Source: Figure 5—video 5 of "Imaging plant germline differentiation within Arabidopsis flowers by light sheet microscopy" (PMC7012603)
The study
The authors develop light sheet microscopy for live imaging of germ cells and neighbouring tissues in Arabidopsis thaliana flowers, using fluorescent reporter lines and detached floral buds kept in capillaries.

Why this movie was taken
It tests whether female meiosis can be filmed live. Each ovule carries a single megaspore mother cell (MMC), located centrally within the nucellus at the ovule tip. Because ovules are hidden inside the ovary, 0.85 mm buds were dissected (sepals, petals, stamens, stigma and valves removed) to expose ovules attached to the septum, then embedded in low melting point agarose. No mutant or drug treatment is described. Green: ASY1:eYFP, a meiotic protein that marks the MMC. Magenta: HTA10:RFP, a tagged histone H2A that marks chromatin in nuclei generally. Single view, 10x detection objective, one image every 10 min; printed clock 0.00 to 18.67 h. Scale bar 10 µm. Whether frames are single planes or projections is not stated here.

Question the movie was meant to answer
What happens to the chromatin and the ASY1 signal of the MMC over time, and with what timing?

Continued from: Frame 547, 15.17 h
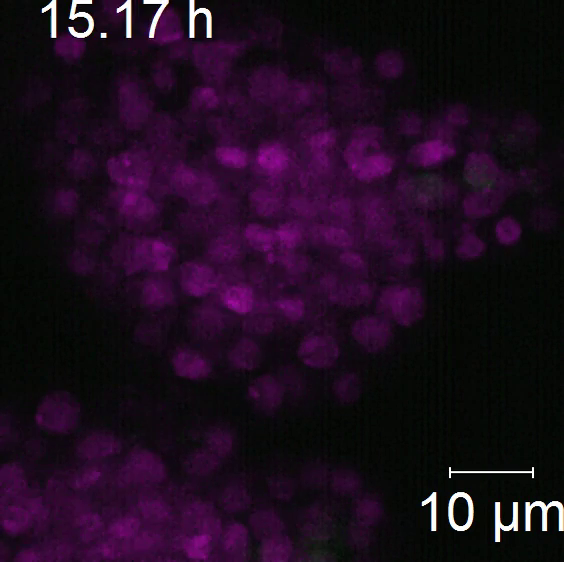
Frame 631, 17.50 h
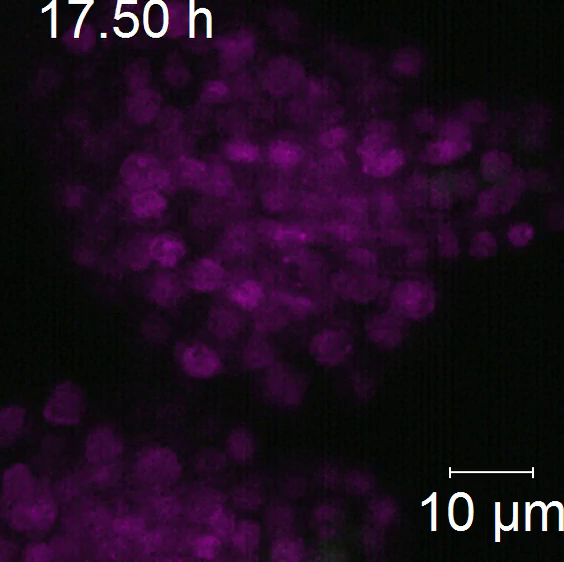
The tetrad has almost finished shedding its meiotic protein. ASY1 declines gradually in both chalazal megaspores and by 17.50 h is barely above background, with only a trace left, slightly clearer at the chalazal-most one. It never spills into the cytoplasm, so turnover without envelope breakdown still fits. The neighbouring ovule's faint ASY1 also fades, although it finished meiosis about five hours earlier, so bleaching or a shifting section may account for part of the loss.

The rounded HTA10-labelled body at the second megaspore persists, still about 4 µm wide, as ASY1 fades beneath it. It moves roughly 2 µm, mostly with the surrounding ovule. Its persistence makes a fleeting overlap unlikely, but a somatic nucleus that stays in section at a slightly different depth fits as well as a megaspore rebuilding its chromatin. No enlargement or mitosis identifies a functional megaspore, and without ASY1 the chalazal-most cell can hardly be followed.

The paired HTA10-bright chalazal nuclei remain two separate, undivided nuclei.

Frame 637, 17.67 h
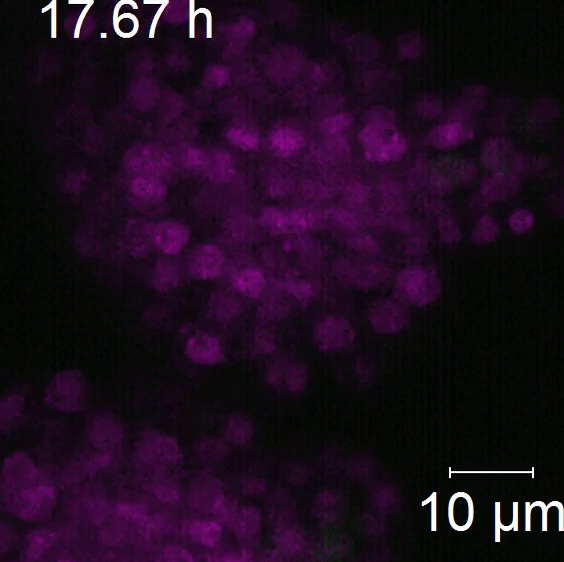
The tetrad stays in its post-meiotic phase over this single 10-minute step, with no sign of division. Traces of ASY1 remain at both chalazal megaspores, unchanged in level from the previous frame and at the limit of detection, so nothing here points to new synthesis or a further loss.

The HTA10-labelled body at the second megaspore loses its crisp, rounded outline and dims slightly. Other nuclei change in section at the same time: one large chalazal nucleus now shows a dark, nucleolus-like cavity, and part of the signal beside another is lost. The body may therefore be a somatic nucleus at a slightly different depth, which weakens the idea that the megaspore is rebuilding its chromatin.

Both ovules drift together by about 1.5 µm. The paired HTA10-bright chalazal nuclei keep their spacing and remain undivided.

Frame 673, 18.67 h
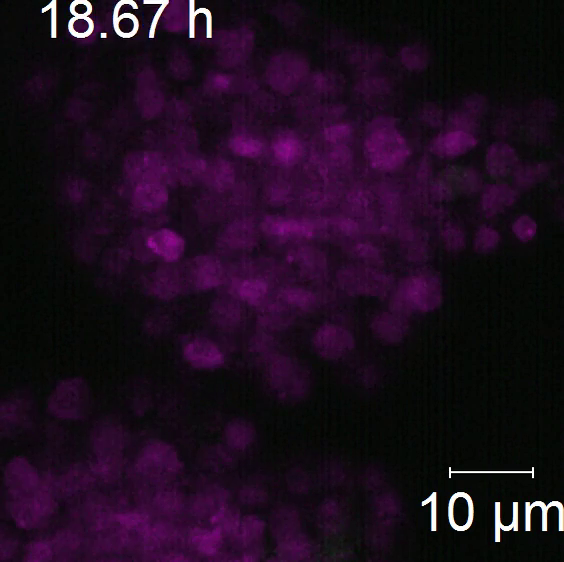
The tetrad ends the recording in its post-meiotic phase, about 11 h after four nuclei formed, with no megaspore division or visible enlargement. The chalazal-most megaspore still holds a trace of ASY1 at the limit of detection. The second megaspore's trace is no longer distinct, while the HTA10-labelled body there regains a rounded outline about 4 µm wide. Because that body softens and sharpens as other nuclei change in section, it still cannot be assigned to the megaspore rather than an overlapping somatic nucleus. Functional megaspore selection therefore remains unresolved: it may need longer, or these markers may not report it.

One somatic nucleus on the chalazal side becomes brighter and more compact in HTA10 between about 18.17 and 18.50 h. Its rim around a darker interior, with no splitting, favours interphase over mitosis. The large chalazal nucleus loses its dark cavity, probably through a change in section. Both ovules drift together by about 1 µm.

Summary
The ovule commits one nucellar cell, the megaspore mother cell (MMC), to meiosis while no somatic mitosis is seen around it. ASY1, a chromosome-axis protein, fills the MMC's single nucleus until 3.33 h, probably late prophase I. Around 3.5 h it spreads through the cell, which probably marks nuclear envelope breakdown. HTA10 shows a metaphase I bar at 3.83–4.00 h and separated masses at 4.50 h, and by about 5.33 h ASY1 occupies two nuclei roughly 12 µm apart. After only about half an hour of interkinesis, both nuclei release ASY1 together (5.67–5.83 h). Four nuclei gather it by 7.00–7.50 h, so the two divisions take about four hours. Both micropylar nuclei lose ASY1 between 8.00 and 8.33 h while the chalazal two hold theirs, then fade from about 12.67 h to a trace by 18.67 h; bleaching or focal drift may contribute to that late fading. No functional megaspore visibly enlarges. The neighbouring ovule runs five to six hours ahead: it goes through what is probably meiosis II from about 0.3 to 1.8 h, and its micropylar products lose ASY1 at 2.0 and 3.0 h.

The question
The movie answers well for the ASY1 sequence and partly for chromatin. ASY1 is nuclear at 0.00–3.33 h, diffuse by 3.67 h, in two nuclei at about 5.33 h, diffuse again from 5.83 h and in four nuclei by 7.50 h, then lost first from the micropylar pair. This times the divisions to within one or two frames, with envelope breakdown inferred rather than labelled. HTA10 is faint but shows condensed chromosomes at metaphase I, their separation by 4.50 h, and clusters at 6.33 h that have split by 6.50–6.67 h; single chromosomes and axes are unresolved in the main MMC. The start of prophase precedes the movie, so its length is unknown. The neighbouring ovule repeats the second division and the micropylar loss, but it is cut off, so full timing comes from one ovule.

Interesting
1. Bright ASY1 points appear in the nucleus just before envelope breakdown; one or two compact foci remain afterwards, become one spot, stay cytoplasmic through both divisions and last, weakening from 8.33 h, until about 12.8 h. The neighbour shows a similar spot. It may be an aggregate excluded from re-import, but could reflect the tag or stress. I am fairly sure it persists, unsure why. Test: immunostain untagged ASY1 in fixed ovules, and image an envelope marker with ASY1.

2. Both dyad nuclei release ASY1 within one 10-min interval, although two domains appear at 6.33 h and a thin line, possibly a wall, from 6.50 h. Shared cytoplasm or inherited timing could synchronise them. The synchrony is clear; the cause is a guess. Test: film a plasma-membrane marker, stain callose and faster-image many ovules.

3. Micropylar nuclei lose ASY1 within about 20 min, roughly an hour after forming, while the chalazal pair beside them does not dim, and the neighbour shows the same order. The selectivity is well supported; that it is degeneration, perhaps with YFP quenched or released as cells fail, is likely but unproven. Test: volumetric imaging with viability, pH-insensitive and functional-megaspore markers.

